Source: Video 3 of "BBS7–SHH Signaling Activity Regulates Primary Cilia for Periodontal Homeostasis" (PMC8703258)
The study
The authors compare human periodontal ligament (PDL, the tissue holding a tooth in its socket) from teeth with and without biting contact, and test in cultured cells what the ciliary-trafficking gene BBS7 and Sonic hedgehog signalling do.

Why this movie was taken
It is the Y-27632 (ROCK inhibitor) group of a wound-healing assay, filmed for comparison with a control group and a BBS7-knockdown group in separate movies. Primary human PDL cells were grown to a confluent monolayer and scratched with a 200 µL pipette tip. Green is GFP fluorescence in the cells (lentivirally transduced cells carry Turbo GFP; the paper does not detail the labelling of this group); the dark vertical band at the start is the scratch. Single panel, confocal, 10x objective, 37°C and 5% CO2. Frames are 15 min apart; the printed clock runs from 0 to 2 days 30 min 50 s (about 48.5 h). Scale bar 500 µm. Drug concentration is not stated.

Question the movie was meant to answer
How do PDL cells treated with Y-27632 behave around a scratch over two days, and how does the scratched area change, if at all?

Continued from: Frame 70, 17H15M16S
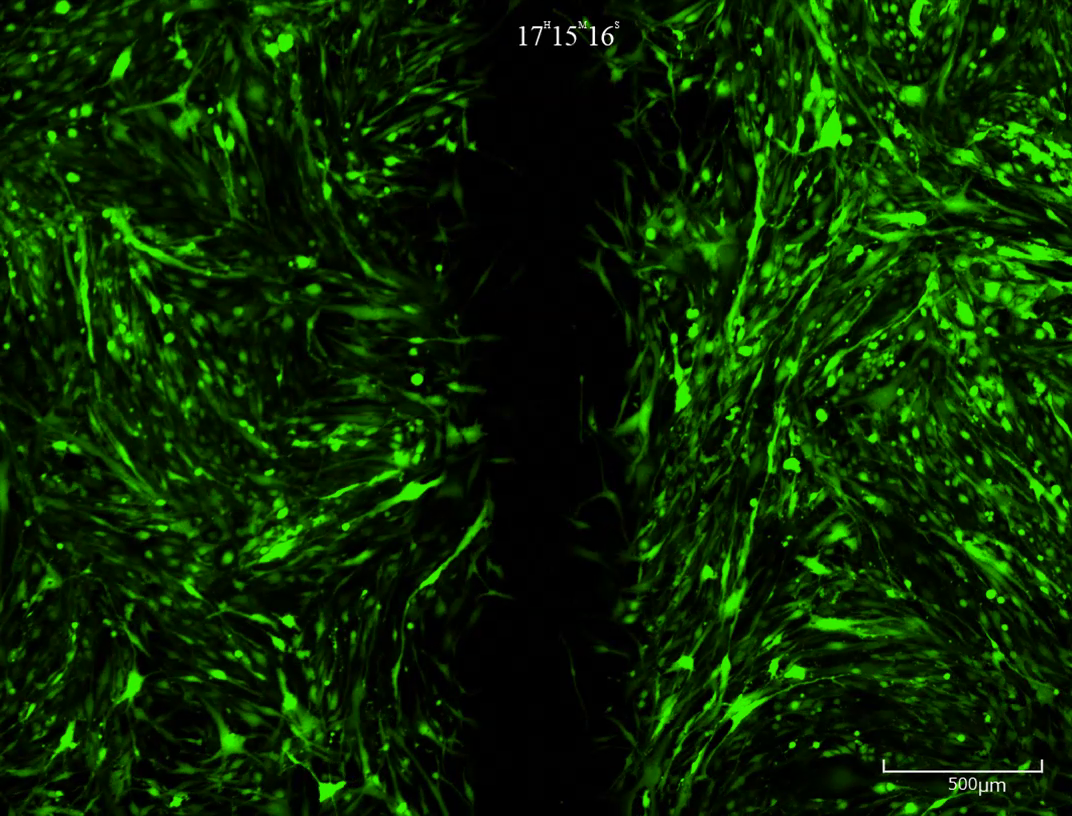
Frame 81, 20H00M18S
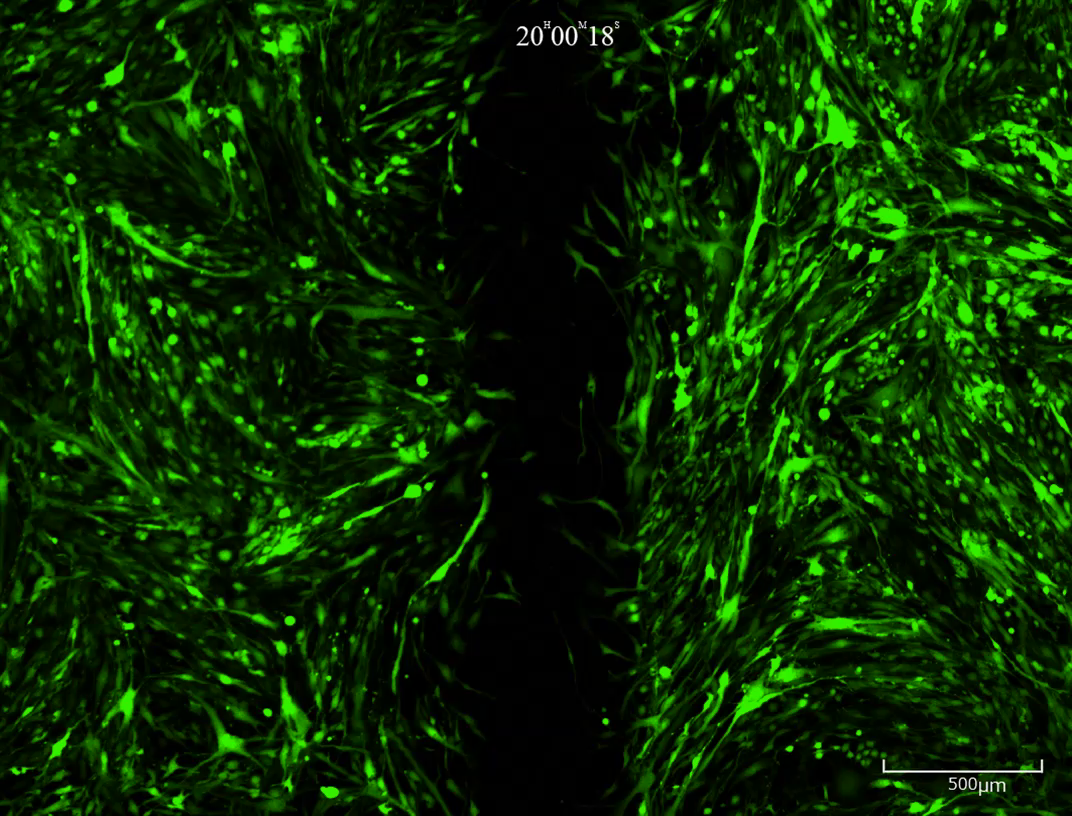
The wound is still closing slowly, but now mainly through individual cells, some of which pull back. On the right, the branched cell at lower mid-height lengthens its front process by roughly 80–100 µm, and upper margin cells gain perhaps 30 µm. A small cell from the old notch also stands well ahead of its neighbours, leaving the leading cells of the two sides only about 150 µm apart there.

The broader cell at right mid-height instead withdraws its gap-facing arm and lies along the margin. On the left, a thick bright cell extends toward the gap until about 19 h 30 min, then contracts within 30 minutes, leaving a small bead where its front had been. Retraction is therefore not simply blocked; residual myosin activity probably remains, and weak adhesion could help fronts fail.

Deep in the right sheet, the finger-bearing cell that collapsed near 13 h spreads again between about 18 h and 19 h 15 min, so a collapse lasting some five hours was also reversible. The round cell beside it stays round throughout, now for more than five hours, long for normal mitosis; arrest or detachment is possible.

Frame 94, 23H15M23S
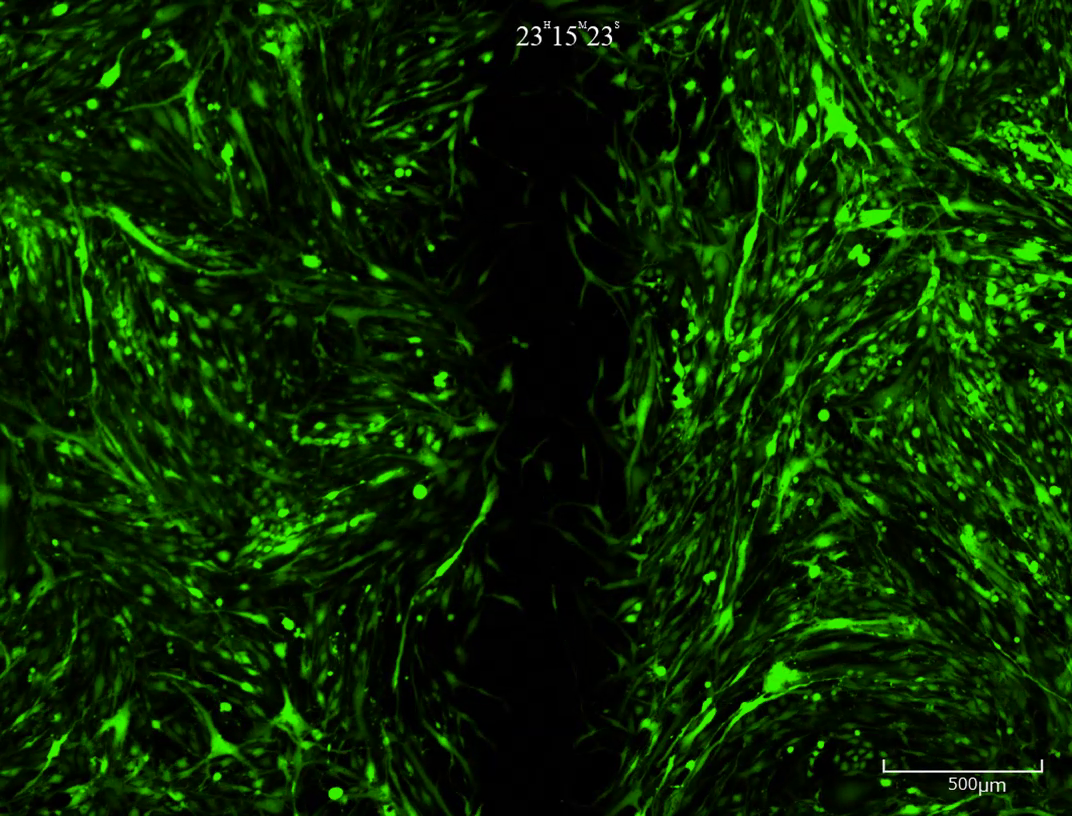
The wound is now being populated by scattered single cells more than closed by a moving edge. The dense margins advance only about 20 µm each, but slender cells stand between them at mid-height, some separated by only about 70–120 µm. An isolated spindle there rounds up at about 20 h 30 min, is lobed half an hour later, and by about 22 h 15 min has become two bodies joined by a thin strand. That is most likely a division inside the wound, with the daughters still linked at the end. The right margin's upper leading cells elongate along the gap rather than across it, so their reshaping brings little closure. The bright left spindle shifts the thick part at its front forward, which fits continued movement of the cell body along a process.

The left cell whose front had rounded now collapses into a sphere, while a nearby round cell becomes lobed by about 21 h. The large branched cell in the lower right sheet compacts late, next to a long process. ROCK inhibition evidently has not prevented retraction, probably because contractility remains. A paired round body in the upper left could be a division. The persistently round cell deep in the right sheet stays round for another three hours, making arrest or death likelier than normal mitosis.

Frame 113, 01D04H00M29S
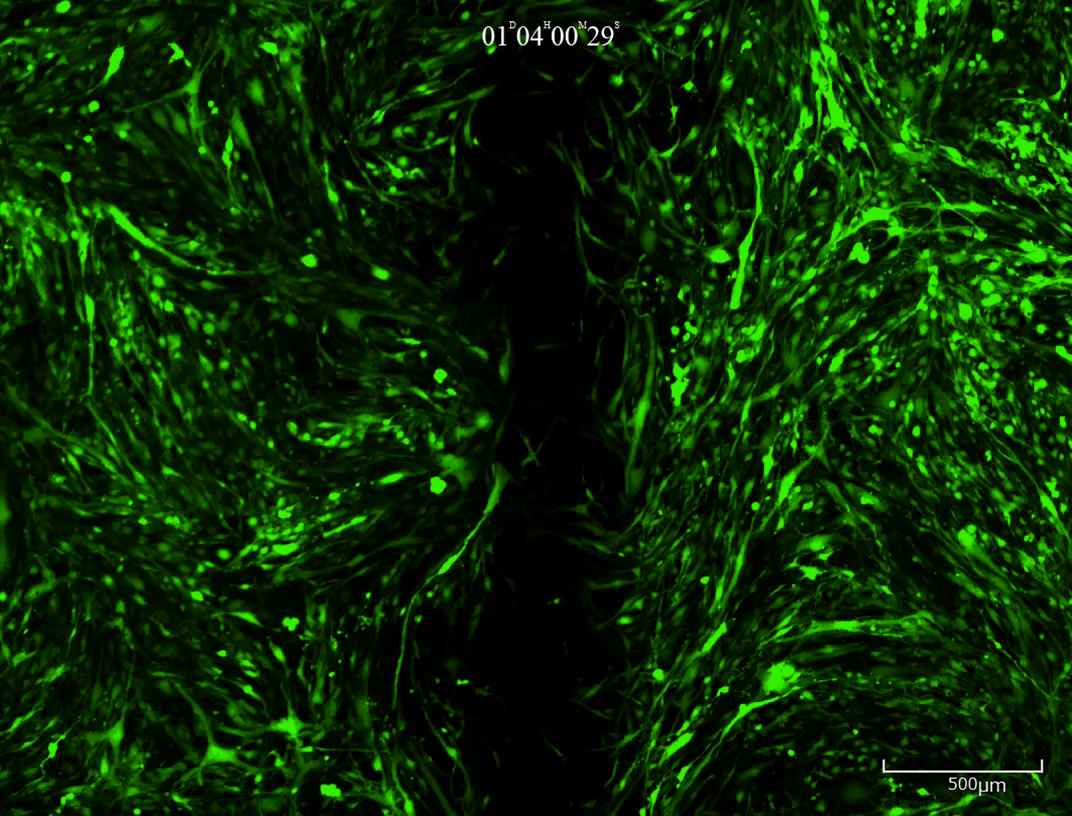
Closure is slowing: the cell-free strip still narrows, from about 330 to 280 µm, but at roughly 10 µm per hour, less than half the early rate, and much of the cells' movement does not carry them across the wound. The lower gap stays open. On the left, the bright spindle shifts its thick front perhaps 50–60 µm, mostly along the wound, and a neighbour stretches along the margin. A sparse cell at mid-gap ends with crossing, thin arms, again suggesting several competing protrusions.

In the upper right sheet, a long bright cell shortens by roughly 100 µm as its lower end draws up gradually over several hours. Tail retraction is therefore slow rather than abolished, probably driven by residual myosin activity, or by ROCK recovering if the drug has weakened. Nearby, a broad cell reshapes into a branched one with thin, spreading processes.

The persistently round cell deep in that sheet, round for about ten hours, is lost between about 24 h 30 min and 25 h, leaving a faint, uneven remnant for one frame; lysis or detachment is likelier than division. The rounded left-margin cell becomes lobed by 26 h 30 min, then compact and angular by 28 h. The upper left pair flattens into spread cells, making division more plausible there.

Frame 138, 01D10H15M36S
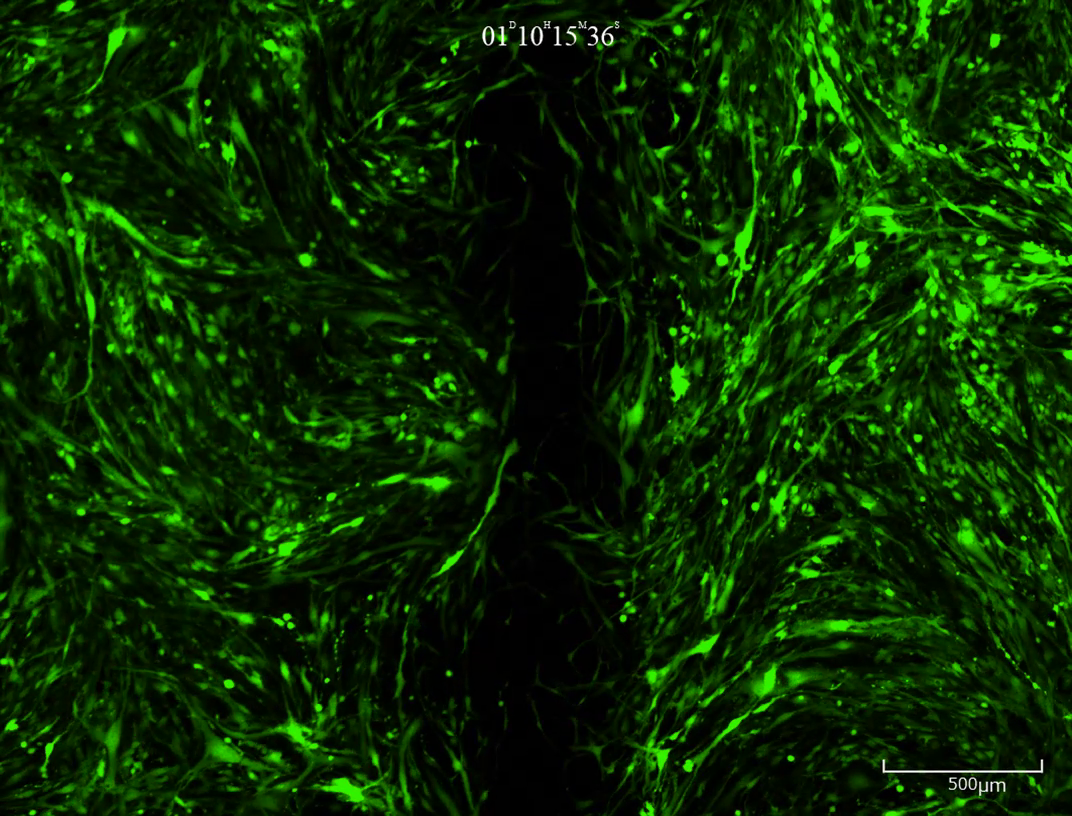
The wound narrows only slowly, while cells recover their shape and redistribute their bodies. Faint, slim cells thinly populate the flanks and the upper end of the gap, but a mostly clear strip of roughly 200 µm persists above mid-height, and the lower gap stays sparse.

The left-margin cell that had rounded and lobed re-spreads from about 28 h 30 min and by about 31 h is a spindle with its thick end toward the wound. No second cell is evident, so reversible rounding or a division that failed to complete fits better than two daughters. A neighbouring round body breaks into a growing cluster of small pieces after 31 h, which favours death.

In the upper right sheet, the shortening cell moves its thick body up by roughly 45–65 µm, while its lower end rises only about 30 µm as a thin process. The body thus outpaces tail removal, consistent with weakened but not absent contractility. The bright left spindle pushes its tip about 85 µm along the wound. The link to the long strand behind it thins from about 32 h and fades, yet the strand itself stays and thickens, so that strand was probably a second cell lying in file rather than a tail being retracted.

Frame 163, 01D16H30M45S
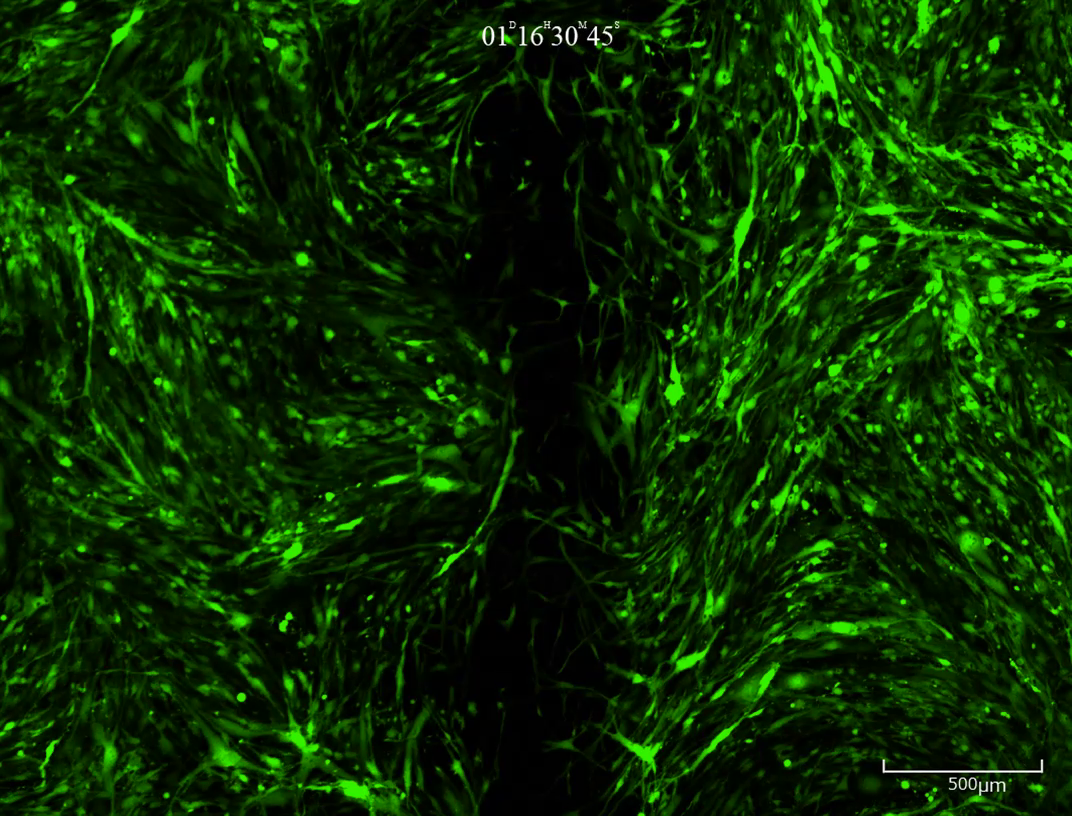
The wound is slowly filling with sparse, branched cells while its dense margins move little. At upper mid-height, a star-shaped cell now stands inside the gap with arms toward both sides, almost bridging it. More slender cells are visible at the top and in the lower gap, where thin arms from the two sides begin to cross. Most of the central strip stays open.

The bright left spindle extends its tip by roughly 40–50 µm along the wound, while the waist behind its front thins to a thread. The rear, however, stays in place with a thick body of its own, so this may be two cells moving apart in file rather than one cell with a stuck tail. At right mid-height, the broad margin cell turns from a spindle into a multi-armed shape, as if no single front dominates.

In the upper right sheet, the long bright cell moves its body up by about 50 µm, leaving a thin lower process. The round body beside it persists until about 37 h, turns lobed, and is lost abruptly near 38 h 30 min, leaving a faint smear; lysis or detachment fits better than re-spreading.

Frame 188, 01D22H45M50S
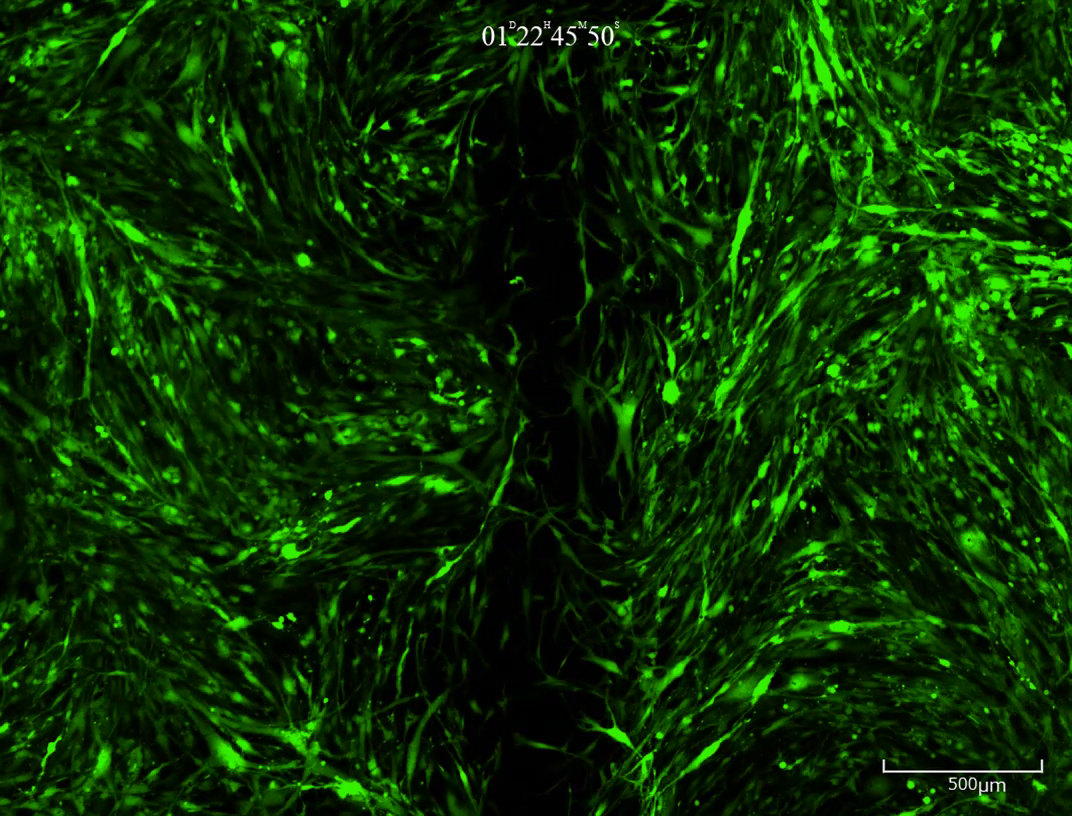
Thin cells are increasingly linking the two sides, but the wound is still not closed by a dense sheet. Across the lower middle of the gap, slender arms from both margins cross or overlap in an open lattice, and faint looping processes occupy the strip above; cell bodies remain few there. Reach therefore still exceeds mass movement. Such gains can be lost: the star-shaped cell that almost bridged the upper gap lets go of the right side, becomes a plain spindle by about 42 h 30 min, shortens along its length toward the left, and is a smooth sphere by 45 h 45 min. By 46 h 45 min that sphere has two lobes. The sequence of shortening, rounding and lobing fits mitosis, though blebbing could look similar.

At the lower right margin, a branched cell gradually shifts its body roughly 60–90 µm gapward along its front arm, so net translocation remains possible, probably with residual myosin activity. The multi-armed right margin cell instead elongates along the wound, so its many-armed state was temporary. The bright left spindle gains only about 35 µm at its tip, and the body behind it stays put on a thinning thread, as expected if two cells lie in file; slow tail release remains the alternative.

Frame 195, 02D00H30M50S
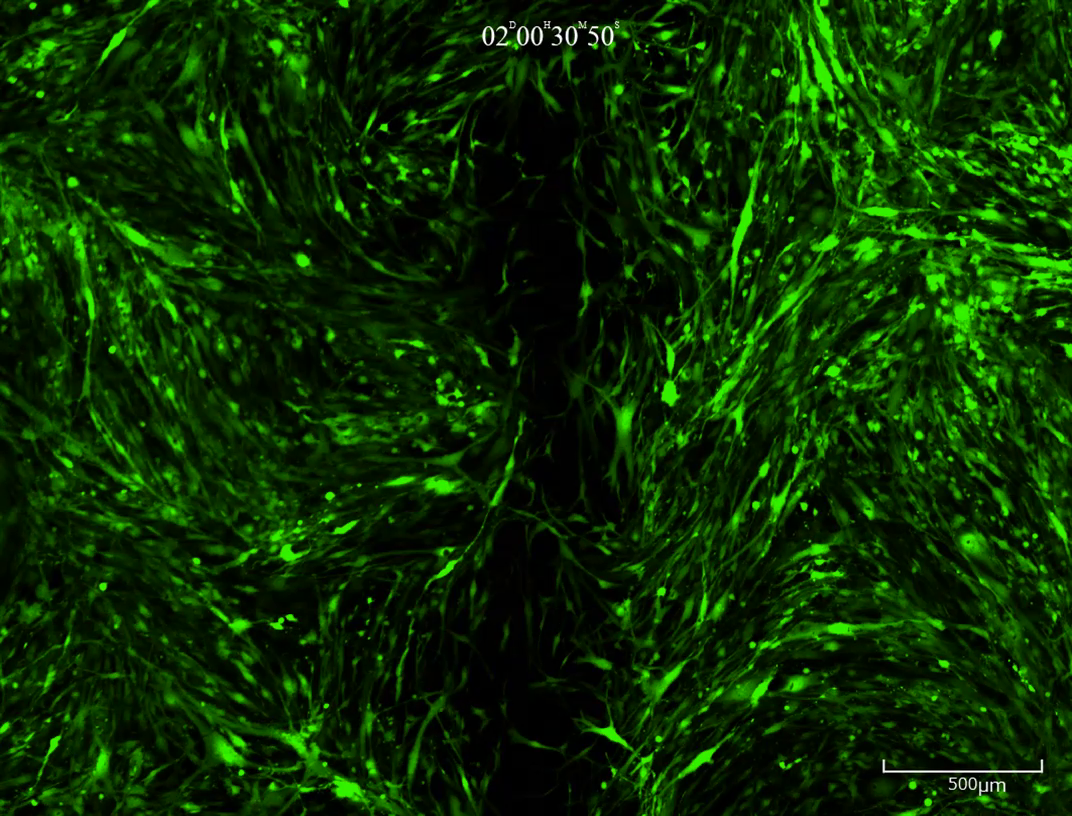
Cells are still remodelling inside the wound, but the margins gain essentially nothing, so this last stretch confirms slow, incomplete closure rather than a late surge. The two-lobed body in the upper gap draws back into one lump at about 47 h, with a few tiny fragments beside it, then re-spreads as a single bright spindle end to end with a paler slim cell that was already there. That fits a division whose furrow regressed, which weak RhoA–ROCK contractility could cause, but simple rounding and recovery is also possible. Beside them, a long thin cell gathers a thicker body midway along its length, while some faint loops across the central strip are less distinct. Such thin links are evidently transient and do not reliably pull cell bodies across.

The long cell in the right sheet keeps its trailing end in place, as weak tail release predicts; the bright left spindle's rear also stays, but it holds a thick body and is probably another cell. After two days, sparse cells link parts of a gap once about 790 µm wide, leaving a cell-free strip of roughly 140 µm on average, narrower at some heights and wider at others. The swirling domains persist. Whether ROCK inhibition slowed closure can only be judged against the control.

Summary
Periodontal ligament fibroblasts close a scratch by protruding and adhering at the front, then pulling the rear forward with ROCK-driven actomyosin tension. With ROCK inhibited, the GFP-filled cells still migrated. Both margins began advancing between 1 and 3 h, and the cell-free gap narrowed from about 790 µm to 600 µm by 7 h 30 min, some 25 µm per hour. The ragged left notch largely filled by about 17 h. Slim, branched cells then led, some separate from the margins. Closure slowed steadily without stopping: the free strip was about 425 µm at 17 h, 280 µm at 28 h and 140 µm at 48 h 30 min, the last 20 hours bringing only about 7 µm per hour through sparse cells and transient thin links.

Throughout, cells rounded up; some divided, some re-spread and some were lost. Rears and tails were drawn in, often slowly. Retraction was therefore not abolished, probably because inhibition was partial, waned, or was bypassed by other myosin kinases. Behind the margins, the aligned domains largely persisted.

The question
The scratched area shrinks substantially yet incompletely: the 0 h and 7 h 30 min frames show early narrowing, 17 h 15 min shows single cells leading, and 28 h and 48 h 30 min show a sparse, slow finish. Cells around the scratch become slim or branched, extend and withdraw processes, and repeatedly round up.

The control movie gives a first comparison. Its gap went from about 1030 to 930 µm by 7 h 30 min, 635 µm at 20 h and 210 µm at 48 h. The treated edges therefore closed faster at first (about 25 against 14 µm per hour), the two had closed by equal distances at 20 h, and the control then gained more. Both lost about 80% of their starting width, and the control also has round cells and a sparse late lattice. An early gain fits a report that Y-27632 sped scratch closure of periodontal ligament stem cells over 24 h (PMC5661246). With one field per group and different starting widths, this is not a test; replicates are needed. Unlabelled or dim cells would also make the gap look emptier than it is.

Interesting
1. Cells collapse and recover, divide or disappear. A bright right-margin cell collapses at 6 h 45 min and spreads again only by 13 h; a finger-bearing cell takes from about 13 to 19 h. A notch cell and a mid-gap cell appear to divide, while a late one lobes and then returns to a single spindle. A round cell lost after ten hours probably lysed or detached. I am confident about the recoveries and fairly confident about those two divisions. Whether failed furrows are commoner with the drug needs a nuclear marker and a caspase reporter in both groups.

2. A cell body can move ahead of a slowly released tail, as in the long cell of the upper right sheet, where the lower end rises over many hours. Residual myosin or microtubule motors could drive this. I am moderately confident. The bright left spindle looks similar, but its rear holds a second thick body, so it may be two cells in file. Phospho-myosin staining, drug washout and blebbistatin would test it.

3. Several margin cells elongate along the wound rather than across it, from the start on the right and in the gap by 28 h. Contact guidance by neighbours or deposited matrix could divert motion from closure. The alignment is clear; the cause is a guess. Measuring orientation against displacement in control and treated cells, with fibronectin imaging, would test it.

